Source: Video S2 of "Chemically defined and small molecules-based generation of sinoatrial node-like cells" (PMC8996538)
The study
The authors differentiate human pluripotent stem cells towards heart muscle in a chemically defined medium (CDM3), by switching WNT signalling first on and then off. They then test whether small molecules acting on WNT, FGF and retinoic acid signalling steer cells towards a sinoatrial node (pacemaker)-like type.

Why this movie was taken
It shows a living culture from the PBC group, treated with all three molecules: CHIR99021 (WNT agonist; best dose and time 5 µM, days 4-6), PD173074 (FGF signalling inhibitor; 0.96 µM, days 6-8) and BMS-189453 (retinoic acid signalling inhibitor; 5 µM, days 6-8). Companion movies show CDM3 alone and PBC after metabolic purification. It is one transmitted-light view with no fluorescent marker evident. Scale bar 500 µm. The cell line, day of filming and frame interval are not stated; other PBC tests were at day 24. The red Chinese text is a screen-recorder watermark.

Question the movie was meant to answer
Does the treated culture show any spontaneous movement, and if so, where in the field and in what spatial and temporal pattern?

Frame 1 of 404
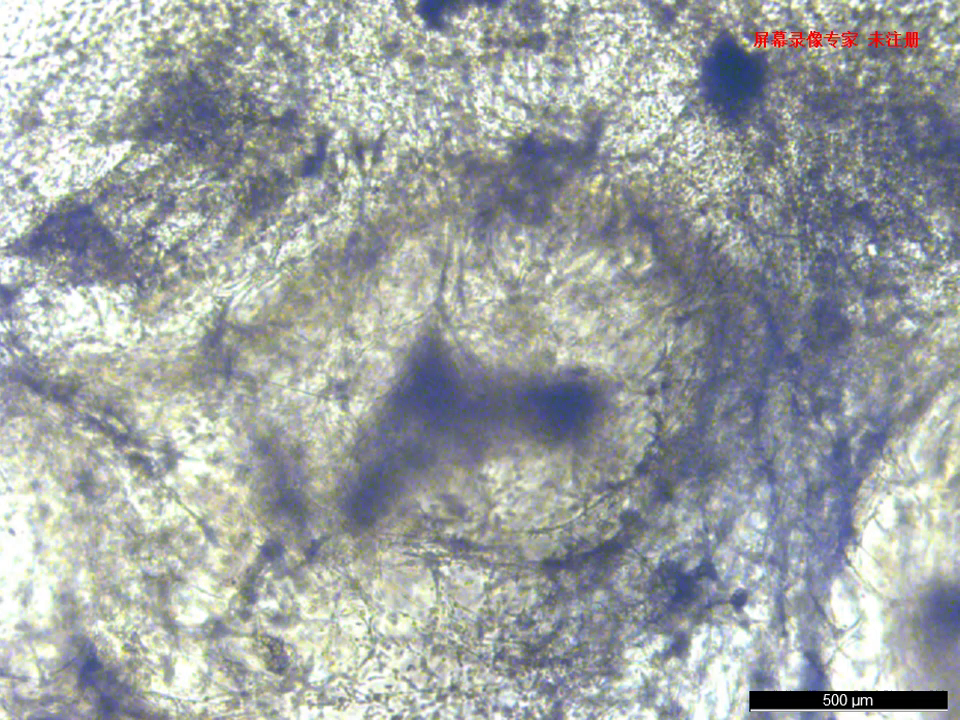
The culture is a multilayered sheet of cells derived from human pluripotent stem cells and pushed toward a pacemaker fate. WNT activation, then inhibition, takes such cells through mesoderm to cardiac progenitors; here a second WNT pulse followed by FGF and retinoic acid inhibition is meant to favour sinoatrial node-like cells over working myocardium. In native nodal cells, the HCN "funny" current and rhythmic calcium release from the sarcoplasmic reticulum depolarise the membrane until it fires. Calcium entry then drives actin-myosin shortening, and gap junctions pass the impulse to neighbours. The movie tests whether these cells drive themselves, and whether they beat as one coupled sheet or as separate foci.

In this frame the cells have piled into thick, light-blocking ridges and clumps. A branched aggregate several hundred micrometres long sits within a thinner, roughly oval area, bordered on one side by a dense band of tissue. Fine strands run from the aggregate's apex and along the oval's rim, probably aligned cells or matrix under tension, which could carry a local contraction outward. Without a marker, shape cannot separate nodal-like cells from other cardiomyocytes or stroma, and one still cannot show beating. This frame is therefore the mechanical reference, its contraction phase unknown.

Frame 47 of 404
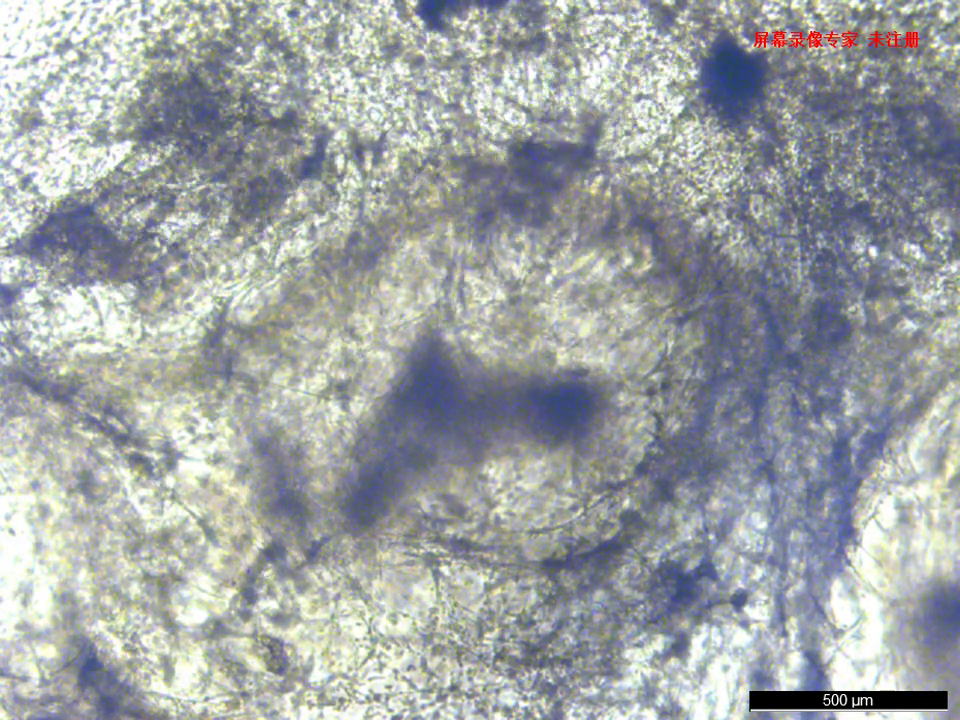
The culture is already beating, in several separate places and at different rates. The tissue at and beyond the oval's upper edge twitches near frames 5, 10, 20, 25 and 34 and is contracting again now. Each time it moves about 6 µm toward the oval and drags the strands roughly 8 µm, up to 14 µm, sideways. Dark patches outside the rim, on the side away from the dense band, twitch near 6, 23 and 47. The outer upper part of the band beats evenly, near 9, 19, 29 and 39, and tissue at the band's foot and beyond the aggregate's slanting arm also beats.

Brief, reversible shifts of this kind fit cardiomyocytes, in which calcium entry and release trigger actin-myosin shortening. The strands are probably passive links, and the thick aggregate moves only about 1 µm, so it looks inert or anchored. The different timings argue against stage movement and against one pacemaker driving the whole sheet. None of this identifies nodal cells.

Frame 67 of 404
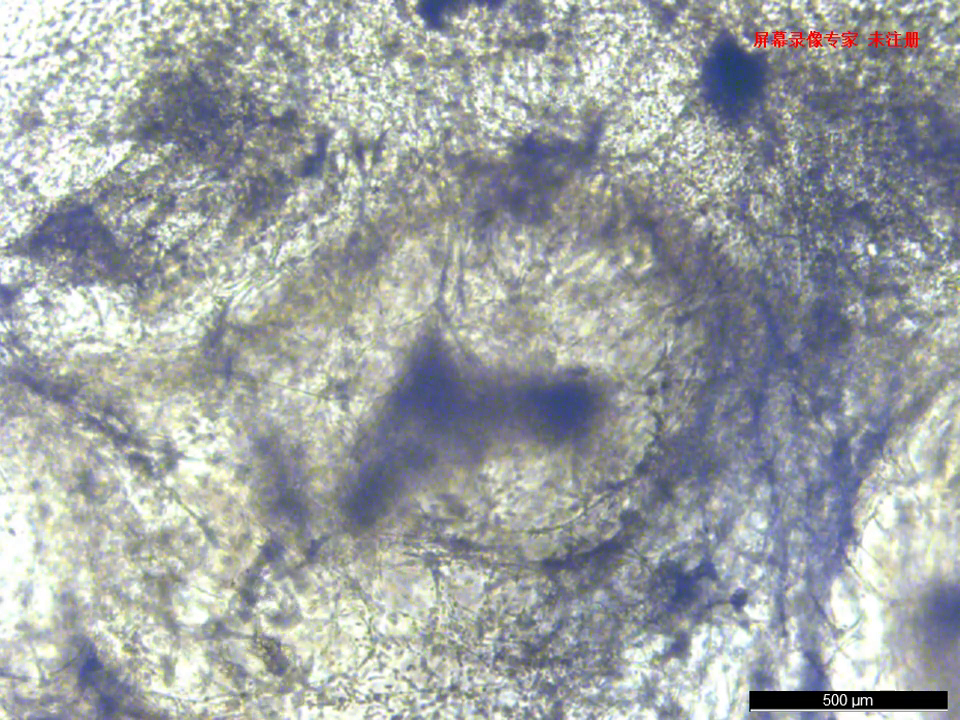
The strands spring back within about two frames of the contraction at frame 48, and the field pulling them then twitches twice more, near 59 and 64. Each movement lasts only about two frames at half height and ends in the same sharp, converging form. Such fast, repeatable recoil supports cardiomyocyte twitches over migration or tearing. Probably calcium is pumped back into the sarcoplasmic reticulum by SERCA and expelled by sodium-calcium exchange, so cross-bridges release and the stretched matrix recoils.

The other groups continue on their own schedules. The outer band beats near 49 and 59, ten frames apart as before. The patches on the opposite flank relax and beat once more, near 62, and the band's foot beats near 56. Tissue beyond the aggregate's slanting arm beats about every eight frames and is contracted now, while the strands are at rest. Rest in one place therefore says little about the rest of the culture.

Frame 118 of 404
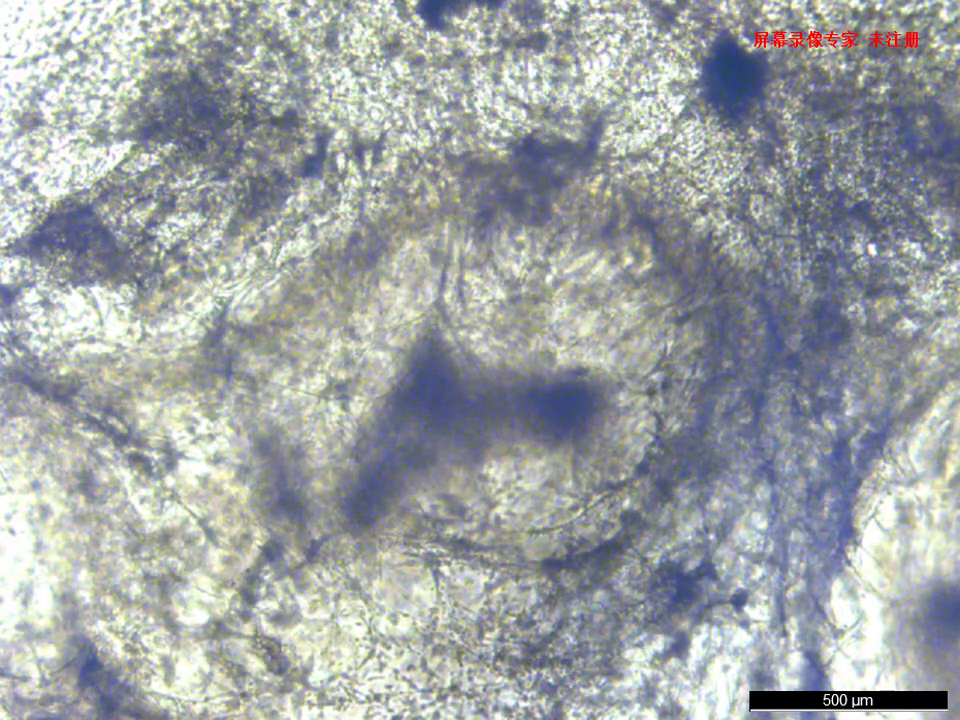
At least five groups of cells keep beating, and their timings slide past one another, as expected of weakly coupled self-firing groups. The outer band holds an almost even ten-frame beat, near 69, 79, 89, 99 and 110. Tissue beyond the aggregate's slanting arm beats about every eight frames, and an adjoining group nearer the arm about every nine. The band's foot beats near 72, 93 and 109. Several groups coincide near 109-110 and then separate again, so that meeting looks like chance, not one shared impulse.

The field that pulls the strands is less regular: it twitches near 78 and 83, at 90, then near 100 and 105, and then rests through the current frame. The flank patches beat near 81 and 103, inside the two pairs, but not with the lone beat at 90. Steady firing in the band fits cells that depolarise at a constant pace in diastole, probably through HCN and calcium-clock currents; grouped firing suggests interaction between neighbouring regions. Transmitted light shows only the movement.

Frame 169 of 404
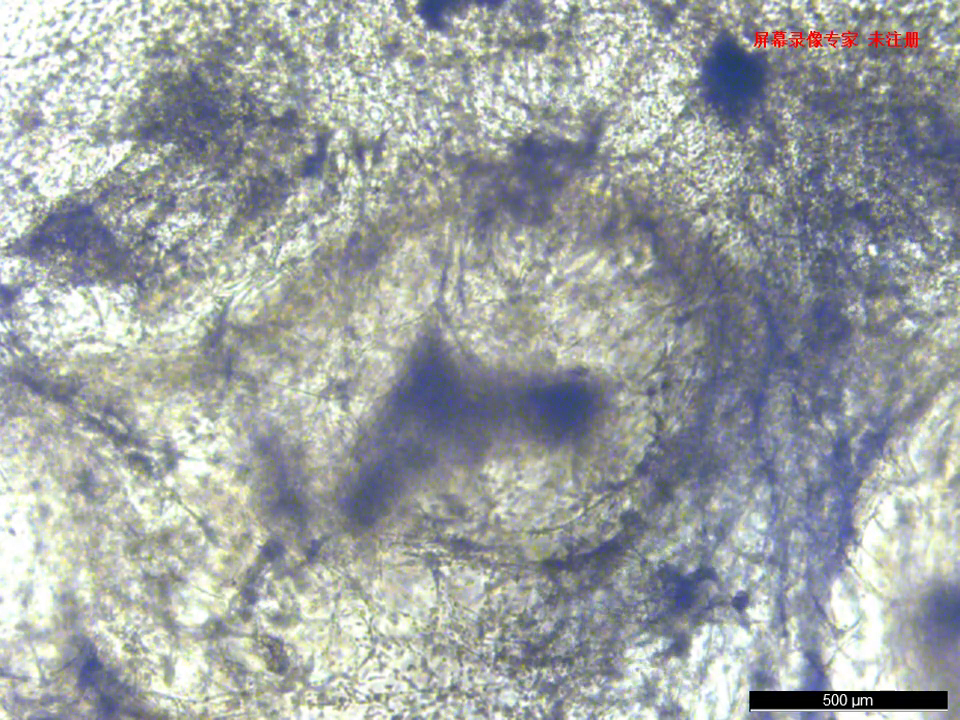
The strand-pulling field beats in four close pairs, near 121 and 125, 132 and 137, 144 and 149, and 162 and 167. Between the two beats of each pair the patches on the opposite flank contract once, near 124, 134, 147 and 165. The flank lags the first beat by about two to three frames, and the strand field's second, usually weaker, beat follows shortly after. This order suggests that the two regions are coupled: an impulse may cross slowly to the flank and return as an echo beat. Sinoatrial echoes were demonstrated in isolated rabbit atrium (PMC1502043). Paired firing of one focus, with the flank too refractory to follow the second beat, would look similar.

The outer band keeps its ten-frame beat (120, 130, 140, 150, 161) through all of this, so it seems electrically separate. The band's foot beats near 125, 147 and now again. The strands have just relaxed from the beat at 167, so this is a pause between groups, not a quiet culture.

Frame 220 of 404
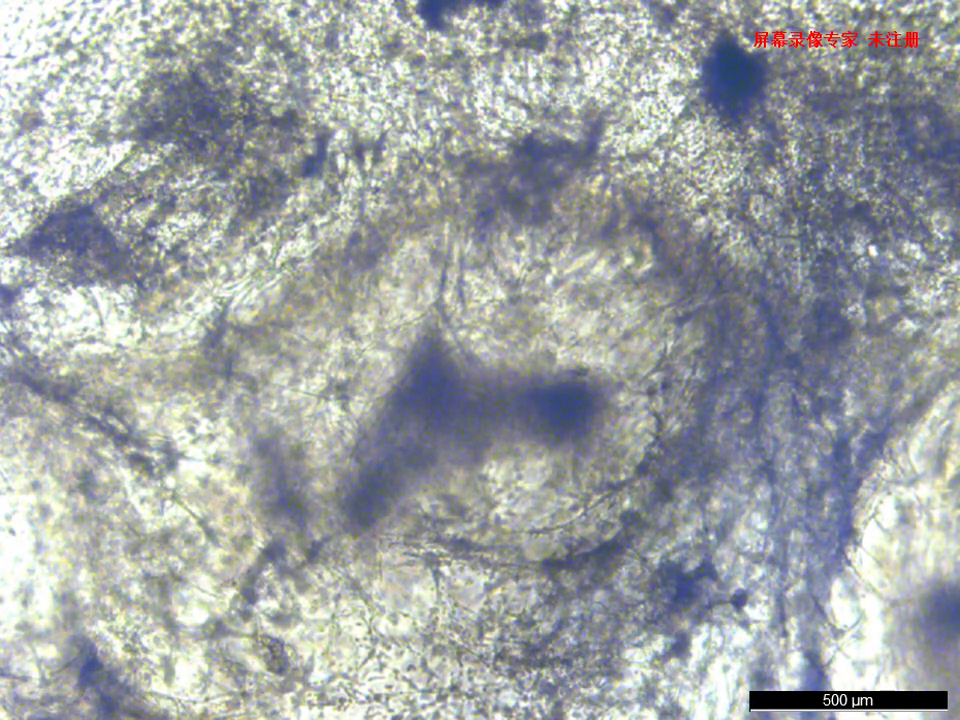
The tissue at the foot of the dense band probably follows a faster neighbour with block. A small site just beyond it twitches about every seven to eight frames, near 177, 184, 192, 199, 207 and 216, while the larger foot area contracts only near 184, 201 and 216, with every second twitch. Before that it beat 22 frames apart, about every third. Such whole-number ratios are expected when a small focus drives tissue that is still refractory, or too large a load, after its last beat. In the sinoatrial node the balance between source and surrounding load limits spread in a similar way (PMC4244803). Membrane recordings would be needed to prove it.

The strand field again beats in pairs (173 and 178, 185 and 190, 203 and 208), with the flank patches contracting inside each pair, and then rests through the current frame. The outer band continues near 170, 181, 191, 201 and 212 and is beginning its next beat. The group by the aggregate's slanting arm misses a beat between 182 and 200, so its firing or conduction is not perfectly reliable.

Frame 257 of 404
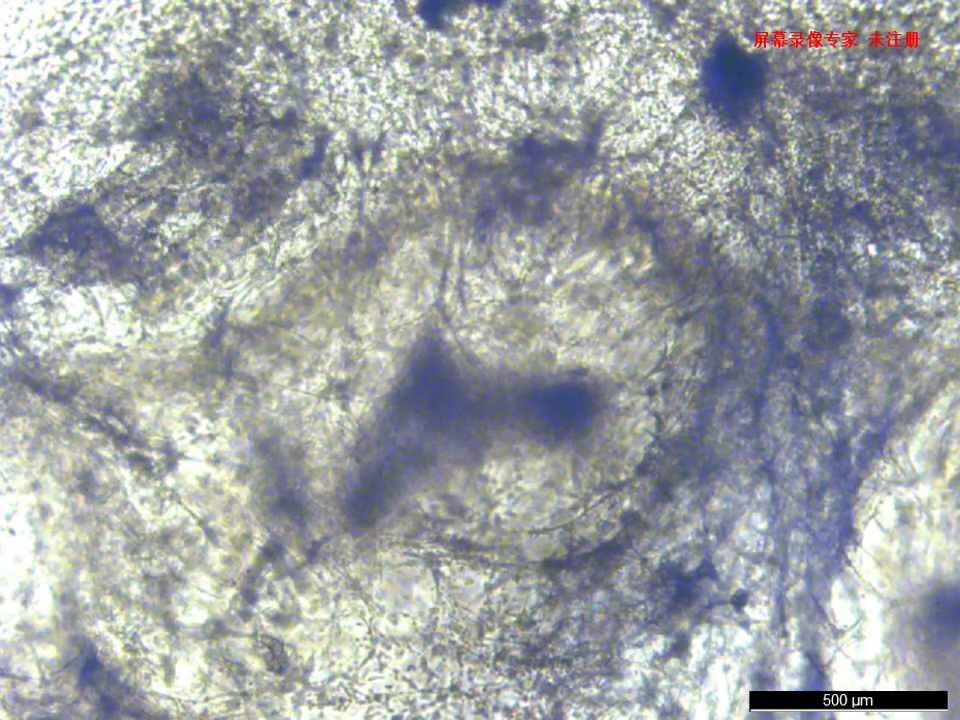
The strand field and the flank patches again look linked. The field twitches near 223 and 228, then 234 and 239, with the flank contracting between the beats of each pair, near 226 and 236. At 245 the field twitches alone: the flank does not respond, and no early second beat follows; the next comes nine frames later, at 254. The lone beats near 34 and 90 also lacked an early partner. If the second beat were an echo returning from the flank, losing conduction to the flank should abolish it, so this favours the echo over a focus that simply fires twice. Three lone beats are few, and the timing is mechanical, not electrical.

In the current frame the flank patches are contracted, about three frames after the beat at 254, while the strands are still almost at rest. The outer band beats on near 222, 232, 242 and 252, and the band's foot near 232 and 254. The resting shape is the same between beats, so there is no slow contracture.

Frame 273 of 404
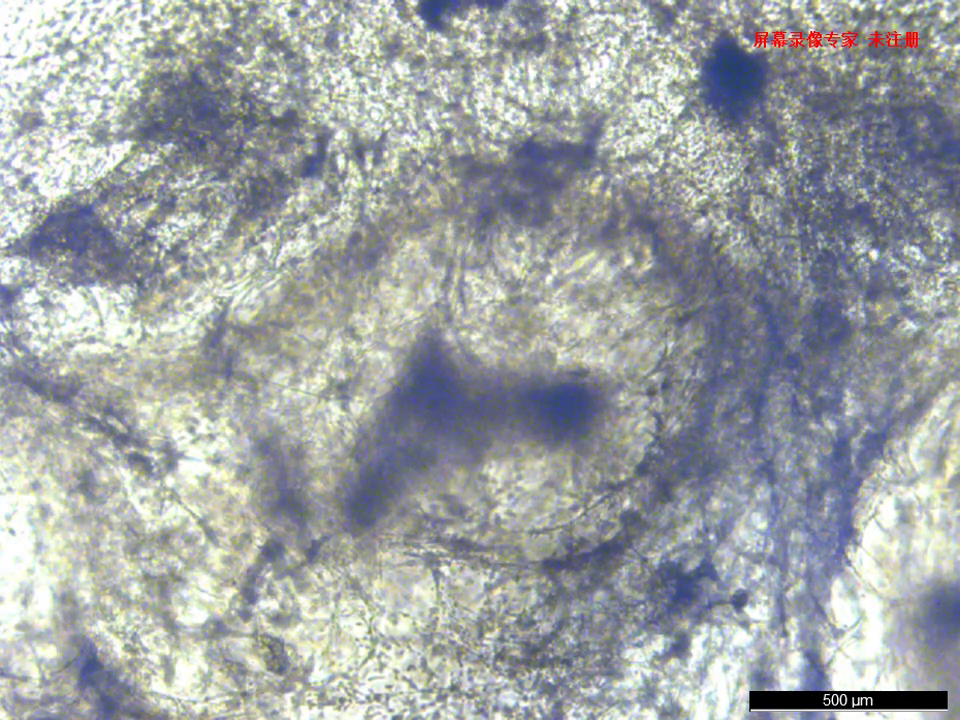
The strand field completes its pair near 258, just after the flank patches contract, then pauses for about 15 frames and is starting to contract again now. The strands begin to shift and lose sharpness while the aggregate hardly moves. During this pause the flank patches relax and also stay still, so neither region drives the other for a while. If they form one coupled unit, its next cycle probably waits for a pacemaker site within the field to reach threshold.

The pause belongs to that unit only. The outer band contracts near 262 and 272, shifting its texture by about 4 µm, up to 10 µm, away from the round clump. The band's foot beats near 270, and tissue beyond the aggregate's slanting arm near 258 and 267. The band moves while the strands are still, so they are not tugging it; its cells are probably shortening themselves. The round clump moves only slightly, about 2-3 µm, when the strand field contracts, which fits a passive pull.

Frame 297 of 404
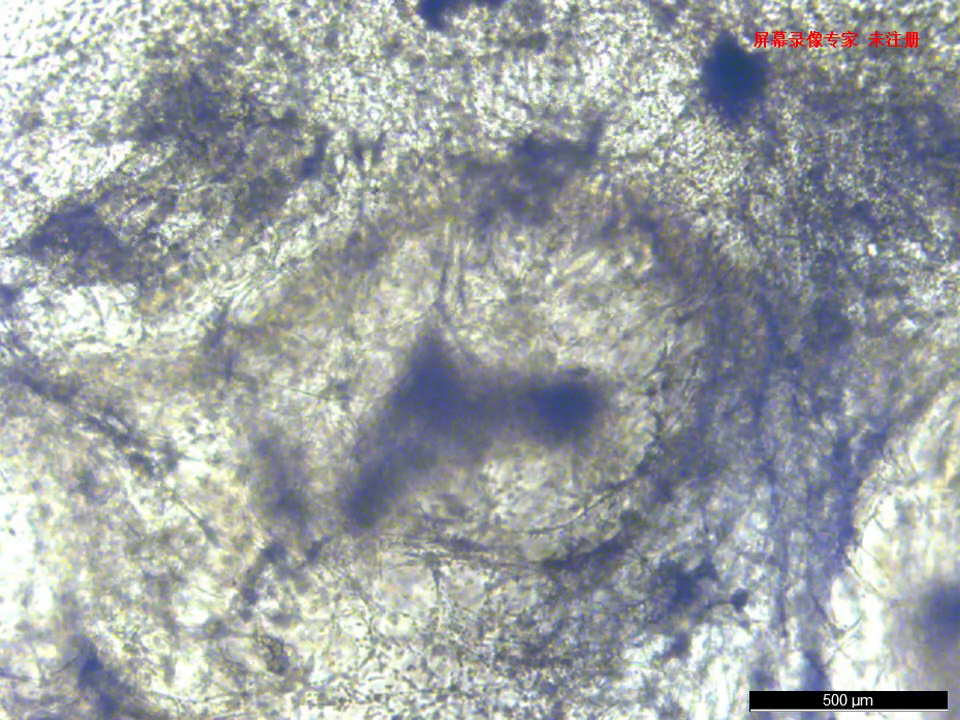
The strand field finishes the contraction begun at 273, beats again near 278, rests for about 16 frames and beats at 294. The flank patches contract near 277, between the paired beats, and again now, three frames after the beat at 294 and while the strands are at rest. The sequence of field first and flank a few frames later repeats that seen before. A delay this consistent fits slow conduction through a narrow or poorly coupled bridge better than two unrelated clocks. Stroma or sparse gap junctions could cause it, but neither can be seen.

Recoil is fast and returns the strands to the same shape after every beat, as expected when calcium is cleared and elastic matrix restores length. The outer band beats near 283 and 293 and the band's foot near 292, without regard to the field's pause. The group beside the aggregate's slanting arm beats only near 280 and 296, about twice its usual nine-frame interval, so it has probably dropped beats.

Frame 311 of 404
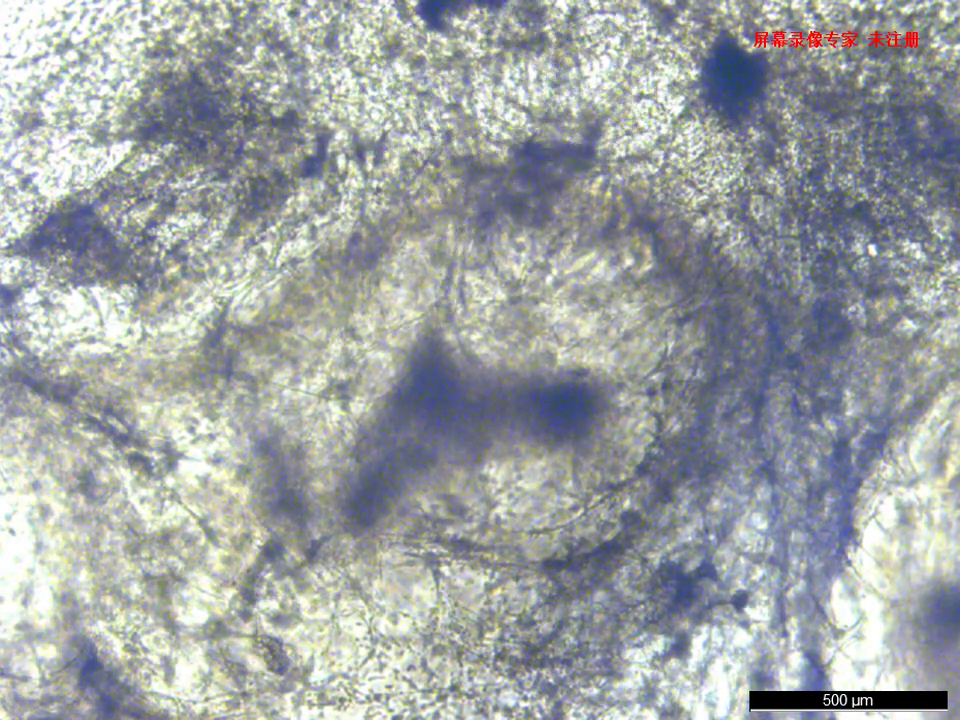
The strand field now fires in a quick run, near 299, 305 and in the current frame, about six frames apart and without its usual long pause. The strands soften and shift by roughly 10 µm with each beat, and the tissue at the oval's upper edge moves toward the oval. The beat at 299 completes a pair around the flank contraction at 297. The flank contracts again near 308, between the next two beats, so the field-flank-field order is kept while the gap between pairs shortens.

The field can therefore fire again soon after an early beat, so its long pauses cannot be explained by a fixed refractory period alone. A spontaneous site that sometimes fires early, or an impulse that keeps passing back and forth between the two regions, would both fit. The outer band, meanwhile, beats near 303, ten frames after its last. No impulse is seen crossing the whole sheet, although short conduction times would be hard to resolve at this frame rate.

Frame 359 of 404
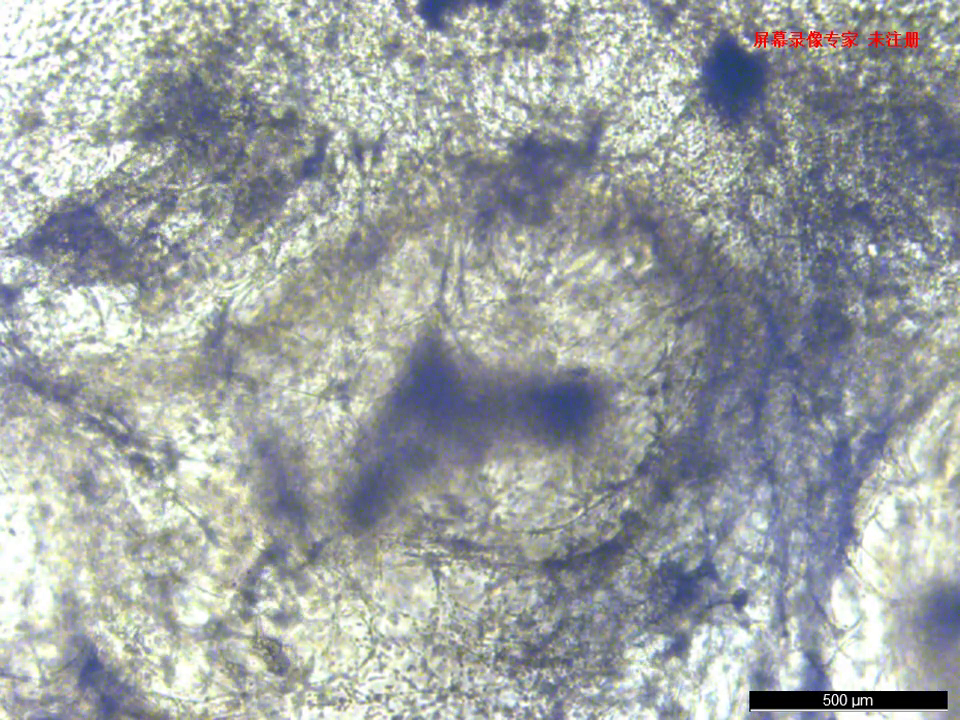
The strand field beats near 317, 322, 335, 340 and 356, and the flank patches contract near 320, 340 and again in the current frame, while the strands are sharp between beats. The flank usually follows the field's first beat by two to five frames, and the field's next beat comes after it; near 340 the two are almost together, the flank slightly ahead. The dark patches are thus a real contractile area, reached at a different time from the strand field, and probably coupled to it.

The outer band keeps its steady beat, near 313, 323, 333, 344 and 354. The band's foot beats near 329 and 351, 22 frames apart, with about every third twitch of the faster site beside it. Tissue beyond the aggregate's slanting arm beats about every eight frames, and its neighbour near the arm skips twice, with beats only at 323, 341 and 358. Regular and irregular groups coexist here, so local differences in pacemaker drive and coupling probably set the pattern, not a change affecting the whole dish.

